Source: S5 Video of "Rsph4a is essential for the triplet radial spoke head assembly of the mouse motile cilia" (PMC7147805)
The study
The authors ask what the protein Rsph4a does in mouse motile cilia. Rsph4a is related to radial spoke heads, parts of the inner structure of the cilium, and its human counterpart is a primary ciliary dyskinesia gene. They compare wild-type and Rsph4a knockout mice, filming cilia in trachea, brain ependyma and oviduct, and also study cilia by cryoelectron tomography and antibody staining.

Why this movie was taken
It is the wild-type oviduct recording, the control for the knockout oviduct. Oviduct tissue was dissected at postnatal day 21 into culture medium and filmed live between slide and cover glass. Single panel, transmitted halogen light, 100× oil objective, high-speed camera; no stain or fluorescent marker, so grey levels are only optical contrast. The methods give 200 frames/s for oviduct cilia and 0.082 µm per pixel; the caption gives a speed of 10 frames/s, probably playback. Whether the file keeps every recorded frame and the original pixel size is not stated. No clock, scale bar or labels are visible in the two frames supplied.

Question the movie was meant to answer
How do cilia of the wild-type oviduct move, and what is their motion pattern?

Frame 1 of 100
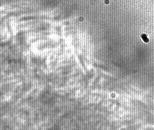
The epithelium lining the mouse oviduct contains multiciliated cells, each carrying a tuft of motile cilia on its luminal face, among secretory cells. Inside each cilium, nine doublet microtubules surround a central pair. Dynein arms make neighbouring doublets slide, and basal anchoring and interdoublet links turn that sliding into bending. Radial spokes, whose heads face the central pair, are thought to help decide which dyneins pull when, keeping the bend in one plane. In other work, oviduct cilia beat back and forth and help carry the egg toward the uterus, while airway cilia of patients lacking RSPH4A often swing in circles or stiffly. This wild-type tissue has intact spokes, so it sets the normal pattern against which the knockout can be judged.

Here the epithelium borders open medium. The pale, streaky band between the lumen and the darker tissue is about 4 to 5 µm deep if the 0.082 µm pixel holds, close to the length of roughly 5 µm reported for mouse oviduct cilia (PMC4538602). Much of this band, including its raised crest, shoulder and slope, is therefore probably the ciliary layer seen from the side, with overlapping cilia blurring individual shafts and bases. The small round or oval bodies, some out in the fluid, are only about 0.3 to 0.5 µm across at that scale, too small for cells, so they are probably debris. A single frame cannot show whether the cilia are beating, in which plane, or how fast.

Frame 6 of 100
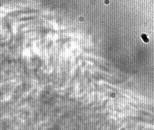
The cilia are actively beating: within five frame intervals the pale layer along the lumen takes up a new arrangement, changing about eight times as much as the dark tissue beneath it, so tissue drift cannot explain it. Dynein-driven sliding, converted to bending, is the likely cause. Deep in the shoulder the shafts shift mainly toward the crest. The oblique streak there holds its place at first, then fades and is lost as its cilia bend away or leave focus. Beside it, the single streak gives way to several roughly parallel shafts lying along the luminal outline, with a new arc appearing farther into the lumen. Such alignment suggests neighbouring cilia share a beat axis, but no shaft can be followed through a stroke, so planar beating is not yet shown.

If every frame was kept at 200 frames/s, this spans about 25 ms, probably only part of a beat. The round and oval bodies stay fixed, so they are probably stuck to glass or in the optics and cannot report flow.

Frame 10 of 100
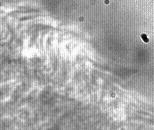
Cilia in the depth of the shoulder turn around: their crestward shift stops near frame 7 and becomes down-slope by frames 8 to 10, so the opposing dyneins have probably taken over there. Neighbouring cilia are at other stages, so the epithelium is beating but not in unison. On the crest, a short, dark patch lengthens step by step into a smooth arc following the luminal outline, most clearly in the last two frames, probably as bent cilia swing into line and into focus. On the adjoining slope, the parallel shafts fan farther into the lumen for about two frames, then rapidly thin out, leaving one fine line close to the border and a blurred shadow beyond. In other ciliated epithelia, fluid coupling can order such offsets into travelling waves, but no wave is demonstrated here.

The shafts' shared orientation fits a back-and-forth stroke, though loss of focus leaves out-of-plane motion possible. No tuft has clearly returned to its starting pose, so beat frequency cannot yet be read. Paired streaks beyond the crest barely move, perhaps a tissue fold or resting cilia.

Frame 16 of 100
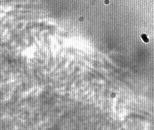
The shoulder's cilia are sweeping down-slope, and their shafts now refill the slope's profile. From the sparse state at frame 10, parallel shafts build up from about frame 13, and by frames 15 and 16 they curve from the shoulder down the slope and into the lumen. Inside the shoulder the pattern shifts down-slope by about 0.13 µm per frame, if the original pixel size holds, faster than the crestward drift of the first frames. The fainter outer texture over the slope moves toward the crest over the same frames, so the two sets are out of step. The fan loosely resembles the one near frame 6, but the shoulder's pose differs, so no beat rate can be taken from it.

The crest arc shortens and breaks up as the slope fills. On the shoulder, patchy contrast gathers into a smooth curved band, while upright streaks beneath give way to oblique ones, probably as many cilia lean over together. In other cilia and flagella, such a swing is thought to need dyneins active on only one side of each axoneme (PMC6249098).

Correction: the paired streaks beyond the crest also fade and rearrange, so they are probably moving cilia. Planar beating is favoured, not proven.

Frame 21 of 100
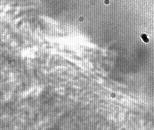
The cilia on the shoulder sweep over and come to lie low across the slope, then slow down. In frames 17 and 18 the oblique streaks beneath the bright band give way to long, nearly straight shafts pointing down the slope. Those shafts keep that direction through frame 21, while change within the shoulder's depth falls to less than half its level during the sweep. A fast swing followed by near-stillness suggests a stroke reaching its end, where the pulling dyneins probably shut off before the opposing set takes over. A neighbouring layer coming into focus could also contribute.

Farther down the slope, the upright patch dissolves into streaks along the border by about frame 19, two or three frames after the shoulder's sweep is fastest, so several tufts share one axis but not exactly the same timing. Over the outer slope the arcs thin out, leaving a fine line near the border and a shadow beyond, as texture there keeps moving toward the crest. The pose of frame 10 is not closely repeated, so no beat has yet been completed. No shaft visibly circles, which favours back-and-forth beating, but tips cannot be tracked.

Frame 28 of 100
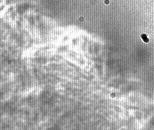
The outer cilia on the shoulder leave their flattened pose and swing back toward the crest, so the slowing at frame 21 was probably the turnaround between strokes. Through frame 23 the smooth band still lies low while the shafts beneath shorten and lose order. From frame 25 the band lifts into an arch toward the lumen, and the area beneath breaks into upright streaks and dark spots, perhaps cilia seen nearly end-on. The opposing dyneins have probably taken over in this layer. The deeper straight shafts hardly move over the same frames, so they are still dwelling at the down-slope end or belong to another row.

Farther down the slope, the aligned cilia turned crestward a few frames earlier, near frame 21, and by frames 26 to 28 they leave the border and rise into arcs, so neighbouring tufts reverse at similar but not equal times. Reversal along one axis favours back-and-forth beating, but the end-on spots leave motion toward the objective possible.

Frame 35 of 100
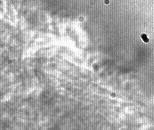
The outer cilia on the shoulder continue the swing that began near frame 25, rising off the slope and leaning back toward the crest. The arch over the slope breaks up through frame 30, leaving a blunt projection pointing down-slope. This gathers into an upright tuft by frame 33, and by frame 35 the tuft stands farther into the lumen with its slope-facing edge drawn back. The shafts beneath stay low and change little throughout, with the smooth band clear above them. The rising tuft is therefore probably a separate row at another stage of its beat, or the outer ends of cilia whose bases have not yet lifted.

The slope's crestward motion slows to a stop by frame 35, and its profile thins to a fine line near the border with a dark shadow beyond. The match to earlier sparse states is poor, so this does not mark a completed beat. The tuft retraces the slope-to-crest path more slowly than the shoulder swept down it, as expected if this is a return stroke, though depth remains hidden.

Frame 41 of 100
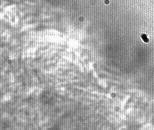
The outer cilia of both shoulder and slope reverse and begin to move down-slope together, the slope leading by about two frames. The shoulder tuft changes little through frame 37, then narrows to a spike by frame 39, sinks and fades to haze by frame 41. Its apparent motion turns from crestward to down-slope at about frame 38, so the fading is more likely the start of the opposite swing, or bending out of focus, than a fold toward the crest. Parallel streaks come to lie along the crest over the same frames.

On the slope, shafts begin pointing down-slope around frame 37 and by frames 40 and 41 form a long parallel fan. Deep in the shoulder, low shafts still creep slowly toward the crest, so inner and outer layers now move in opposite directions. This suggests rows at different stages, each probably alternating between opposing dynein sets. The earlier fans near frames 6 and 16 did not come from one tuft at a fixed interval, so they give no beat rate. The shared shaft direction favours back-and-forth beating, but individual tips remain untracked.

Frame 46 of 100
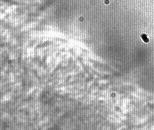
Outer cilia from the crest and shoulder sweep down-slope while the deeper shoulder cilia begin to move the other way. Between frames 42 and 43 long arcs extend from the shoulder into the lumen over the slope, covering the beaded border beneath, and their direction and reach then change little. Texture along the crest and outer shoulder keeps streaming down-slope through frame 46, so this layer is still in its stroke and has not paused. In the shoulder's depth, crestward motion speeds up and the pattern changes faster with every frame, as expected if new bends are starting near the bases.

Beyond the crest, oblique streaks rise at frame 43 and fade by frame 46, while a dark patch grows beneath the crest band from frame 44.

The arcs share the down-slope direction of the shafts at frames 18 to 21, but the shoulder as a whole is in a different pose: then its depth was coming to rest, now it is starting to lift. One full beat is therefore longer than the 25 frames between them. The shared axis still favours back-and-forth beating.

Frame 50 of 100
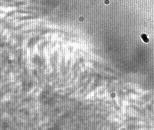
The deeper cilia on the shoulder swing upright toward the crest, ending their long low dwell. From frame 47 the smooth band over the shoulder breaks up, and upright shafts replace the patchy texture beneath it; crestward motion there is fastest near frames 47 and 48. By frames 48 to 50 they form a parallel row whose upper parts curve down-slope. If each curved shaft is one cilium, its lower part has already swung upright while its outer part trails, as expected when a new bend starts near the base and travels outward. Another layer of cilia coming into focus could look similar.

The long slope arcs hold through about frame 48, then thin by frame 50 as oblique streaks appear below them. Beyond the crest, parallel arcs build up over the same frames, so beating remains staggered along the epithelium.

The shoulder now looks most like frames 4 to 7, about 43 frames earlier, and unlike the outer-layer lift of frame 25. This is the first sign of a complete beat, near 4 to 5 Hz if every frame was kept at 200 frames/s. The shared shaft direction again favours back-and-forth beating.

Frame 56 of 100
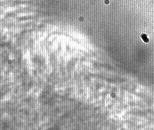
The cilia on the shoulder reach the crestward, upright end of their swing and nearly stop. Their crestward drift fades and crosses zero near frame 55, and frames 54 to 56 show the least change the shoulder has had so far. This is probably the turnaround before the next down-slope stroke, when one dynein set has shut off and its opponents are about to engage. Ragged shaft tops at frames 52 and 53 merge into a smooth dome, edged by a fine arc at frame 56, so the outer parts of these cilia have probably settled into a common curve while the upright shafts persist beneath.

On the slope, parallel shafts lengthen from below the shoulder from frame 53, and by frame 56 they form a long fan along the border, replacing the oblique streaks lower down. They show little net shift along the slope, so cilia rising or coming into focus may explain them as well as a swing. Over the same frames, the arcs that reached over the shoulder from beyond the crest break up behind a dark patch and shrink to short paired streaks, probably as those cilia fold back or leave focus. The epithelium still beats in staggered patches.

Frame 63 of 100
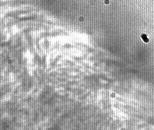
The cilia on the shoulder make their fast down-slope sweep while the outer slope cilia move the opposite way and leave the profile, so the two patches remain at different stages of the beat. The dome becomes a dense arch at frame 58, and by frames 61 and 62 its slope-facing edge forms a blunt, flat-topped projection, probably many outer ends leaning the same way. Beneath it, upright shafts last through frame 59, then give way to shallow arcs and nearly surface-parallel streaks by frames 62 and 63. The later lean of the shafts beneath fits a second row beating just behind the first, though changing focus could contribute.

The deep shoulder moves down-slope at up to about 0.14 µm per frame, if the original pixel size holds, roughly two to three times its typical speed during the crestward return, which took most of frames 27 to 54. Cilia commonly pair a fast effective stroke with a slow recovery stroke (PMC9680496), so the down-slope sweep is probably the effective stroke.

The slope fan holds through about frame 58, then thins to haze and a short streak by frame 63. Lower down, patchy cilia align along the border from frame 59, and beyond the crest smooth arcs return by frame 63. This shared axis favours back-and-forth beating, with tips still untracked.

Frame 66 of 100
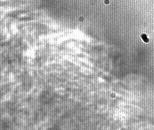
Two layers of cilia on the shoulder move in opposite directions, as if neighbouring rows were at different stages of the beat. The deeper shafts complete their down-slope lean between frames 63 and 64, becoming long, nearly straight and parallel, then slow through frame 66. This is the second such sweep, after the one that ended near frames 18 to 20, and fits a dynein set driving the stroke and then shutting off.

Above them, texture already streams toward the crest, and the blunt projection draws back from the slope and narrows to a peak reaching farther into the lumen by frames 65 and 66. Opposing dyneins are probably lifting these cilia back, though outer parts of the same cilia seen at another depth could also contribute. On the lower slope, parallel shafts blur into a speckled patch with one fine arc, perhaps bending toward the objective.

The two sweeps are about 44 to 46 frames apart, which agrees with the interval between the shoulder's lifts near frames 4 and 47. One shoulder beat therefore lasts about 0.22 s, near 4.5 Hz, if every frame was kept at 200 frames/s.

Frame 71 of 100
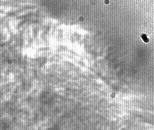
The deeper cilia on the shoulder come to rest low across the slope, while the outer ones swing crestward and rise into the lumen, so the two rows remain offset in their beat. The deeper straight shafts shorten after frame 67 and give way by frame 69 to smooth, low arcs, which barely change through frame 71. Above them the peak broadens into a blunt arch with a slope-facing tip, and by frames 70 and 71 dark spots and upright streaks open beneath it. This closely repeats the lift near frames 25 to 28, about 40 to 44 frames earlier, as expected if opposing dyneins take over once per beat, though the spots could be cilia tilting toward the objective.

Beyond the crest, oblique streaks and parallel arcs build up. Lower down, the speckled patch spreads into shafts reaching outward, so beating remains staggered along a broadly shared axis. The repeat again fits a shoulder beat of 4 to 5 Hz if every frame was kept at 200 frames/s.

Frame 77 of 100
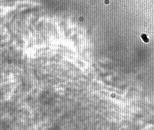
The outer cilia on the shoulder finish their crestward swing and then lose their common lean, while the deeper row beneath stays low. The slope-facing tip of the arch draws up and back by frame 73, and from frames 73 to 76 the tuft separates into upright bundles with dark gaps, softening to haze in frame 77. Its crestward motion fades over these last frames, so a turnaround is probably near. Opposing dyneins probably carried these cilia back toward the crest, but bundles spreading apart could also mean that they tilt toward the objective. The deeper arcs change much less, mainly shortening to a blunt end on the slope, so the two rows remain offset. The upright tuft resembles that of frames 33 to 36, about 40 frames earlier, as expected for the same stage of the previous beat.

On the slope, the oblique streaks standing off the border vanish by frame 74. From frame 75, parallel shafts build up close to the border as texture there shifts down-slope, and cilia lower down align with them. The repeated down-slope direction still favours back-and-forth beating.

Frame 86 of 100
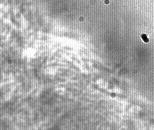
The outer cilia on the shoulder leave the upright pose and swing down-slope, while the deeper row begins to creep back toward the crest. The loose bundles gather into a spike by frame 79, which sinks to haze by frame 81 as the outer layer's motion turns down-slope. From frame 83, long parallel arcs extend from the shoulder over the slope. The arcs keep their direction and reach through frame 86, but texture along the crest and outer shoulder still streams down-slope, so this layer has not yet paused. Opposing dyneins probably handed over during the haze, though a second row coming into focus could supply the arcs.

Beneath them, the slope shafts shorten from frame 80 and leave a beaded border, while the arcs beyond the crest break up by frame 85, so beating stays staggered.

Spike, haze, then arcs also ran through frames 39 to 43, about 40 to 45 frames earlier, so the outer layer too repeats once in this interval, near 4 to 5 Hz if every frame was kept at 200 frames/s. The deep sweep near frame 64 lies between them because it belongs to another stage or row, not to an extra beat. The repeated shared path favours back-and-forth beating.

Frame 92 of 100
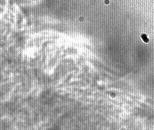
The deeper cilia on the shoulder speed up their crestward return and begin to swing upright, probably as opposing dyneins bend their bases. Through frame 90 the outer band stays low while its texture still moves down-slope, and the deeper row beneath forms low, shallow arcs. In frames 91 and 92 the band lifts into a higher arch, while the shallow arcs give way to nested curves that stand upright on the crest side and bend over toward the slope. The long fine arcs over the slope barely move, so the lift starts on the shoulder, as it did near frame 47.

Lower down, the beaded border smooths into parallel shafts by frame 90, then turns speckled again, while streaks beyond the crest become more upright from about frame 89. Beating remains staggered.

The lifts near frames 47 and 91 are the same stage, about 44 frames apart, whereas those near 25 and 70 involved the outer layer half a cycle earlier. Counting like with like gives one shoulder beat per 44 or so frames, near 4.5 Hz if every frame was kept at 200 frames/s. Repeated lifting and lowering along one path favours back-and-forth beating, with depth still hidden.

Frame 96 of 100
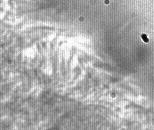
The deeper cilia on the shoulder continue swinging upright toward the crest, and the upright pose spreads from the crest side toward the slope. The nested curves of frame 92 straighten through frame 94, and by frames 95 and 96 they form a row of upright shafts whose outer parts still lean down-slope. The smooth outer band breaks up on its crest side, leaving a blunt bright arch on the slope side, and the outer layer too now moves crestward. Opposing dyneins are probably pulling neighbouring cilia upright in slight succession, though a bend moving outward along each cilium, or a layer coming into focus, could look similar.

Beyond the crest, a smooth arc builds up and reaches over the shoulder, while the long slope arcs persist and oblique streaks replace the beaded border below them, so beating stays staggered.

This combination closely repeats frames 47 to 50, about 46 frames earlier, and no similar pose appears halfway between. It therefore marks one beat, near 4 to 5 Hz if every frame was kept at 200 frames/s, along a repeatable, probably back-and-forth path, with depth still hidden.

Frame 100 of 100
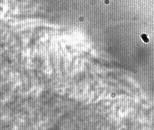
The deeper shoulder cilia approach the upright end of their crestward swing and slow, while the slope cilia fan out, so the two patches again occupy different stages of the beat. The shoulder's crest-side shafts barely change, while the curves beside them break into short upright streaks by frame 100, and the outer arch rises into a blunt peak. Dynein bending probably passes from row to row, though cilia tilting toward the objective could look similar.

Along the slope, the fine arcs shift and thin through frame 98, then a long parallel fan builds by frame 100. Beyond the crest, paired smooth arcs persist. The slope last looked like this near frames 53 and 54, about 45 frames ago, and not near frame 76, so slope and shoulder share one cycle length.

Overall, these wild-type cilia repeat a staggered, probably back-and-forth stroke along a shared axis, with a fast down-slope sweep and a slower return, near 4 to 5 Hz if every frame was kept at 200 frames/s. Untracked tips and hidden depth leave planarity unproven, and the contribution of Rsph4a can be judged only against the knockout.

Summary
Oviduct multiciliated cells move fluid and eggs with cilia whose dynein arms slide neighbouring doublet microtubules. Anchoring turns this sliding into bending, and radial spokes are thought to help select which dyneins pull. This wild-type epithelium beats throughout all 100 frames, about 0.5 s if every frame was kept at 200 frames/s. The moving layer is 4 to 5 µm deep if the pixel size holds, about one cilium length.

In the depth of the shoulder, cilia sweep quickly down-slope (frames 8–20 and 55–66), lie low with little change (about 22–38 and 67–79), then swing upright toward the crest, fastest near frames 47 and 95. The sweep peaks at roughly two to three times the typical return speed, so it is probably the effective stroke. An outer layer follows the same axis at another stage, rising crestward in frames 25–36 and 64–76 and sweeping down-slope in 38–47 and 78–90.

Matching poses recur after about 40 to 48 frames on both shoulder and slope, never after about 22. One beat is therefore near 4 to 5 Hz at 200 frames/s, and the movie holds just over two. Other work reports 23 Hz in excised mouse oviduct at 35 °C (PMC2887877) and about 4 to 8 Hz in vivo (PMC4538602). Temperature, tissue state or dropped frames could explain the slow rate here.

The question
The movie answers partly. Wild-type oviduct cilia are motile and repeat a rhythmic, asymmetric swing along a broadly shared axis, most consistent with back-and-forth beating. The best evidence is the fast down-slope sweep and slower return in the shoulder, which reverse along the border with little motion across it, and the close match between frames 47–50 and 92–96. No shaft was seen to circle.

Planarity is unproven: no tip could be followed through a full beat, rows overlap, and upright streaks and dark spots could be cilia tilting toward the objective. The beat rate depends on an unconfirmed frame rate. In the two companion knockout oviduct recordings the pattern recurs about every 20 frames, so those cilia cycle faster if the frame rates match; this movie alone cannot show what Rsph4a contributes.

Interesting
1. Neighbouring patches beat out of step. Down-slope motion is fastest near frame 42 on the crest, 60 on the shoulder and 64 on the slope. This order could be a metachronal wave running with the fast stroke, through fluid coupling. The stagger is fairly certain; a travelling wave is not shown, because the delays differ between beats. Phase maps from face-on recordings, repeated in more viscous medium, would test it.

2. Deep shoulder cilia dwell at the down-slope end and pause briefly again when upright (frames 54–56). The pauses could be intervals between one dynein set shutting off and its opponents engaging. I am moderately sure of the pauses, less of their cause, since focus changes may contribute. Tracing single cilia at higher frame rates, with ATP varied in demembranated cilia, would test it.

3. Two layers on the shoulder move oppositely (frames 63–71, and 38–46 in the reverse sense), suggesting a phase difference between rows at different depths. The opposite motion is fairly certain, but inner and outer parts of the same bending cilia could produce it. Fast multiplane imaging of sparsely labelled cilia would separate rows and show whether each stroke is planar.

